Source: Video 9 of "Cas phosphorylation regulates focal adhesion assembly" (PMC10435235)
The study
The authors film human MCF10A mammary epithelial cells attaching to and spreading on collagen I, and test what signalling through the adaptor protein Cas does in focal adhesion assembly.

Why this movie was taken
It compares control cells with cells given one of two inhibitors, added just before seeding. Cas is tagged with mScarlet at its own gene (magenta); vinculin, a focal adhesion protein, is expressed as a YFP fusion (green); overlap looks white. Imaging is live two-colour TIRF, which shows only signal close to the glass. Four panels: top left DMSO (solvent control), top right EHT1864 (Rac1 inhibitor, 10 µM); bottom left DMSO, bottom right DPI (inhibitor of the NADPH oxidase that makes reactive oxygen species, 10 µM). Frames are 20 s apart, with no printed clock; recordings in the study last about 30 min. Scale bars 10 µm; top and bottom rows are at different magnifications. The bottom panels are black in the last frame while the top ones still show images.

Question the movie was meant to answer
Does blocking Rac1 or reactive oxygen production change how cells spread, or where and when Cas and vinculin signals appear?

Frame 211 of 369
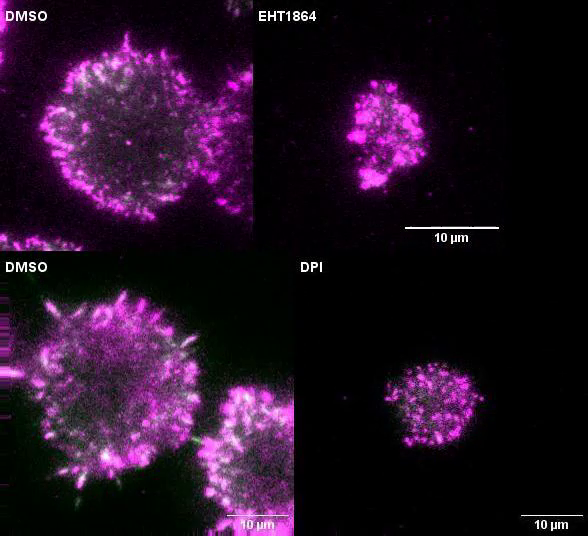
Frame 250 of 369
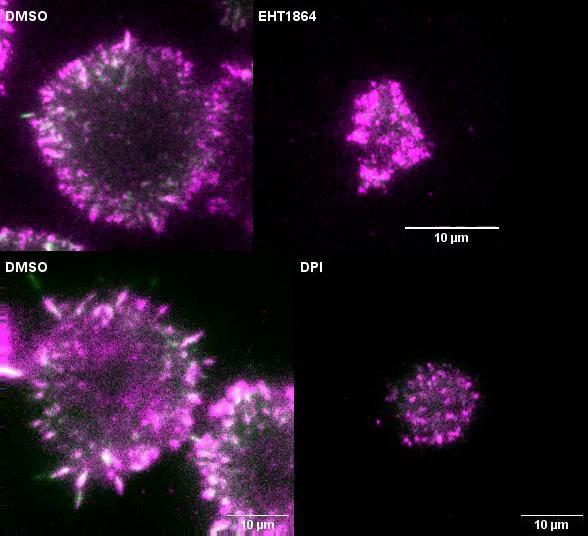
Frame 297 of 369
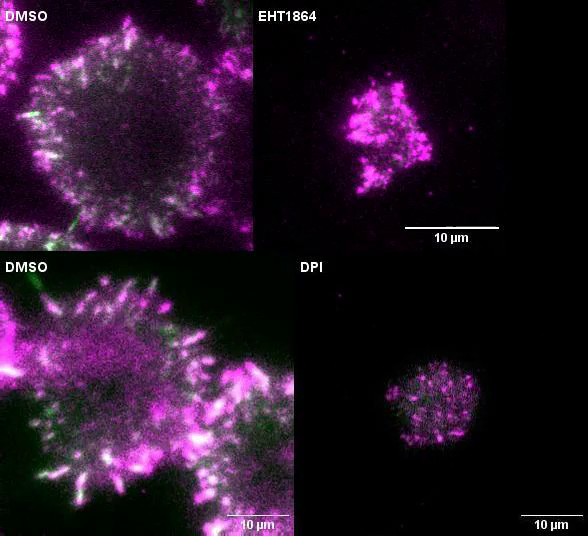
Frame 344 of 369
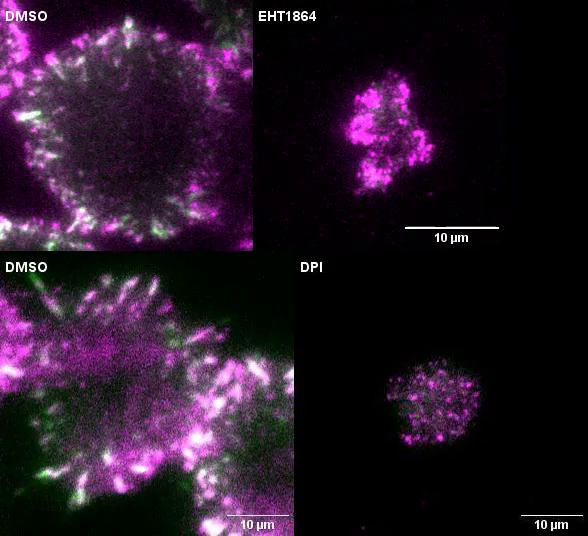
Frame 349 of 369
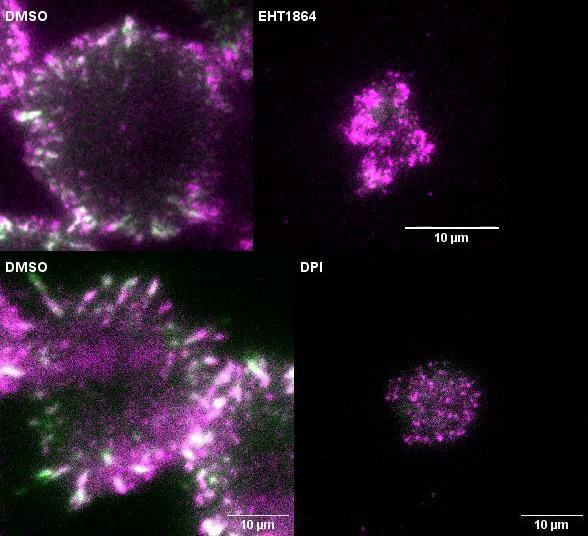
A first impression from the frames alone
One cell makes Cas-first and vinculin-first projections at the same time. Seen: the top spike begins as a Cas spot just outside the rim near frame 188, becomes a Cas-rich spike by 199-211, and turns pale as vinculin joins by about 272-366. On the left flank a projection is vinculin-rich from about frames 230-250 and gains Cas later. Because both orders occur in one cell under one display scaling, expression level or scaling alone cannot easily explain the difference. Inference: arrival order may depend on local history, for example whether integrin binds collagen before or after actin bundles carry vinculin outward.

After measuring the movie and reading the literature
Two cell spikes load adhesion proteins differently
On one spreading cell, one finger-like projection filled with the adaptor Cas about two minutes before vinculin, while another stayed rich in vinculin and poor in Cas for about two to three minutes; which protein reached that second one first cannot be told, and such vinculin-rich starts are a small minority.

A spreading cell touches collagen under its sheet and along projections ahead of it. The source paper argues that Cas clusters form first and vinculin follows 45-60 s later. The first reader saw one control cell with both orders.

Half of that holds. Strict vinculin-first arrival is not shown: the left projection begins grey, with Cas no lower than vinculin (frames 210-219), a blind detector scored it near-equal and flat, and one half-time measure even gave Cas first. Simulated compression turns faint single-colour signals grey, so this file cannot settle the onset.

The later contrast is real. The file has about 87 unique images over roughly 29 min. The top spike gains Cas within one image (0.6 to 72, frames 180-184) and vinculin follows about 130 s later. On the left, vinculin climbs to 86 by frame 249 while Cas stays near 34; Cas then leaps to 124 by frame 261. At equal vinculin the top spike holds over four times more Cas. Both share one cell and one scaling, and compression did not reverse colours at these intensities.

How common is it? Among unselected spots ahead of the sheet, 16 of 371 in this movie and three others' control panels began vinculin-rich and later shifted toward Cas: 9 of 77 in the second control panel, 0 of 37 in the index panel, 2 of 79 in Video 3, 5 of 105 in Video 7, 0 of 73 in Video 1 (the others are Videos 1, 3 and 7). The usual direction, Cas earlier, was seen in 184. Of eight hand-picked projections, two in the second panel (bC, bF) came out Cas-first, and one vinculin-first case lies between two cells. Videos 8 and 10 were not measured.

Cause is untested. In some kymographs Cas loads as the Cas-rich rim closes the gap, resembling filopodia shaft adhesions that mature when overrun by a lamellipodium (PMC4167701). But the top spike carried Cas before the rim's Cas reached it. No actin, membrane or integrin marker was imaged, so filopodial identity and the reader's integrin-before-bundle idea remain inference.

The paper partly contains this: single-cell plots include regions with negative lags (Figure 1-figure supplement 3C-D). Figures 7B and 8C, which report this experiment, show stills and per-cell medians only. What remains new is small: a vinculin-rich, Cas-poor stage on a few projections. Raw two-channel kymographs with an actin or myosin X marker would test it.

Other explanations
1. Same arrival order on both, only later accumulation differs (about 25%; overlaps the above). For: grey onset on the left. Against: weak signal is where compression forces grey, so it cannot decide.
2. Cell ownership or overlap with a neighbour (about 10%). For: bD and the lower-left bridge span two cells; several Video 7 hits lie by neighbours. Against for the left projection: radial to this cell, becomes one of its adhesions.
3. Display or codec artefact (about 5%). Against: same cell and scaling; simulation does not reverse colour at these intensities.
4. TIRF height or focus (under 5%). Against: opposite ratios coexist; lower-panel means drift smoothly; no focus test was run on the upper panel.

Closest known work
Nearest: PMC4167701 (opened at passages): filopodia shaft adhesions recruit vinculin and mature when overrun by an advancing lamellipodium (reached at 120 s, crossed in 80 s more). Same sequence and time scale; differs: live beta3 integrin, fixed vinculin, fibroblasts on fibronectin, no Cas in the passages read.
PMC10435235 (source, opened): same cells, lags of both signs plotted, not tied to projections.
PMC6345628 (opened at passages): BCAR1 and vinculin both found in myosin-X filopodia; no arrival timing in passages read.
PMC3901934 (opened at passages): Cas targeting to adhesions depends partly on vinculin and FAK.
PMC5651867, PMC8009661 (abstract openings only).
Left as new: only the live Cas-poor, vinculin-rich stage on a few projections before Cas loads.

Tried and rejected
First blind detector: missed both index projections, so its counts (34 Cas-first, 34 vinculin-first, 40 flat of 108) are not used; in its bottom panel the sheet edge itself drifted the same way (11 of 30 steps), and in the top panel and Video 3 it drifted the other way. Second detector: a run that returned nothing, then a check, which recovered the top spike (Cas-first), left (flat), bA and bB, but missed bC. Automated half-time on the left (+173 s) is plateau-dependent. A strict rim-triggers-Cas rule is contradicted by the top spike. Detached spots are not all projections, and sheet-edge steps average many pixels, so the 47/371 v 2/124 contrast is not a fair statistical test.

